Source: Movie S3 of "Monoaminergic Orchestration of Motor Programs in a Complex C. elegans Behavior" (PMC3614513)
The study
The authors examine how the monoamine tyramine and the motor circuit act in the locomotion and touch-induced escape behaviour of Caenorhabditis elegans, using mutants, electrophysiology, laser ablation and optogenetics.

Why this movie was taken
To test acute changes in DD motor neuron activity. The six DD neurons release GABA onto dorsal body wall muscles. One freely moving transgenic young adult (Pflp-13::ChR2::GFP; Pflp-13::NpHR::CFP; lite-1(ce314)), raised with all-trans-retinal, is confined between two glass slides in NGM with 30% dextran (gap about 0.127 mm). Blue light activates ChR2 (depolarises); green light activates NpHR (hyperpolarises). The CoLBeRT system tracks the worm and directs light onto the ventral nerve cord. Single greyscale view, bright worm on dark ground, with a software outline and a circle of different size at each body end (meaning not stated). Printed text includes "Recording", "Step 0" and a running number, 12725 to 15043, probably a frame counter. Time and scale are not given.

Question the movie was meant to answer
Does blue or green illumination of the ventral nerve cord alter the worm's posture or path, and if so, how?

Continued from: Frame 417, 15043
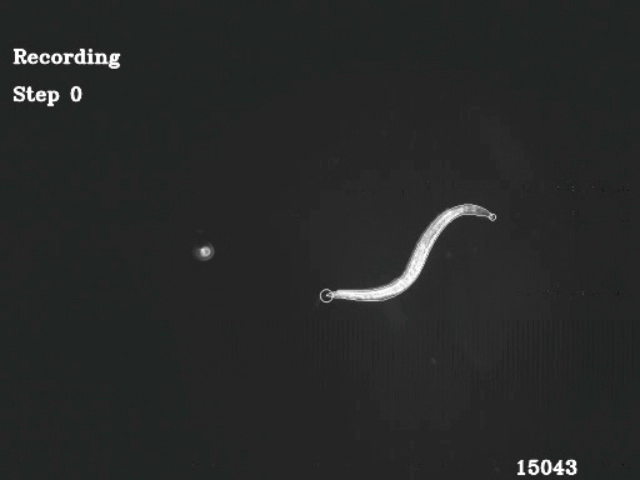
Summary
The worm swims by passing alternating dorsal and ventral muscle contractions from head to tail. From other work, cholinergic neurons drive these bends, while DD neurons release GABA that relaxes dorsal muscle as the body bends ventrally. Before illumination, the wave cycled every 45 to 50 counts in the first segment (12725 to 12815) and every 41 to 44 in the second (14752 to 14829).

Green light, marked from 12817 to 12883, should silence the DD neurons through NpHR. The anterior body bent dorsally by 12851 and formed a U of about 160° by 12859, then released from about 12863. Regular swimming followed, at about 40 to 45 counts per cycle.

Blue light, marked from 14831 to 14897, should excite the DD neurons through ChR2. A dorsal head swing began on schedule near 14840 and crossed the body; then the anterior body folded ventrally from 14874, through about 210° by 14897, and the head tip met the posterior body around 14900. With the light off by 14899, alternating bends continued. A deep dorsal bend without light (14977) and a faster cycle of about 35 counts followed. Rearward waves continued throughout.

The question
The movie answers this partly. Green light coincided with a deep, prolonged dorsal bend (12851 to 12882) that left the worm's axis turned about 80° dorsally, and blue light with a deep ventral fold (14874 to 14908) that left it turned about 85° ventrally. These opposite directions fit less or more GABA on dorsal muscle, and neither light stopped forward waves. In the same study's DD-ablation movie, the worm also circles with its ventral side outward, a dorsal bias. The evidence is limited to one trial per light. The blue response came late, after a dorsal bend had crossed the body. A smaller dorsal bend occurred without light at 14977, with a similar duration at the head, although it turned the axis only 25 to 30°. Spontaneous steering therefore remains possible, and DD activity itself was not measured.

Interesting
First, each light seemed to enlarge a suitable bend that began after onset, rather than the bend in progress, and that cycle also stretched to roughly 50 to 60 counts. DD output may set how deep a bend becomes, and a deeper bend may take longer to release. In other work, silencing the GABA motor neurons as a group lowers undulation frequency (PMC7986531). I am moderately confident in the pattern but not in the cause. Delivering light at set phases of the cycle, with no-retinal controls, would test it.

Second, the head broke out of the dorsal U while green light was still marked (12863 to 12877). Head circuits outside the DD system, or falling cholinergic drive, could end the bend. The release is clear; the mechanism is a guess. Calcium imaging of head motor neurons and dorsal muscle under longer illumination could separate these.

Third, the worm bent deeply dorsally and cycled faster after blue light ended (14977 to 15043). This might be rebound, arousal or ordinary variation, and my confidence is low. Repeated light pulses compared with sham, no-retinal and opsin-free controls, plus GABA-deficient *unc-25* worms carrying the opsins, would help decide.

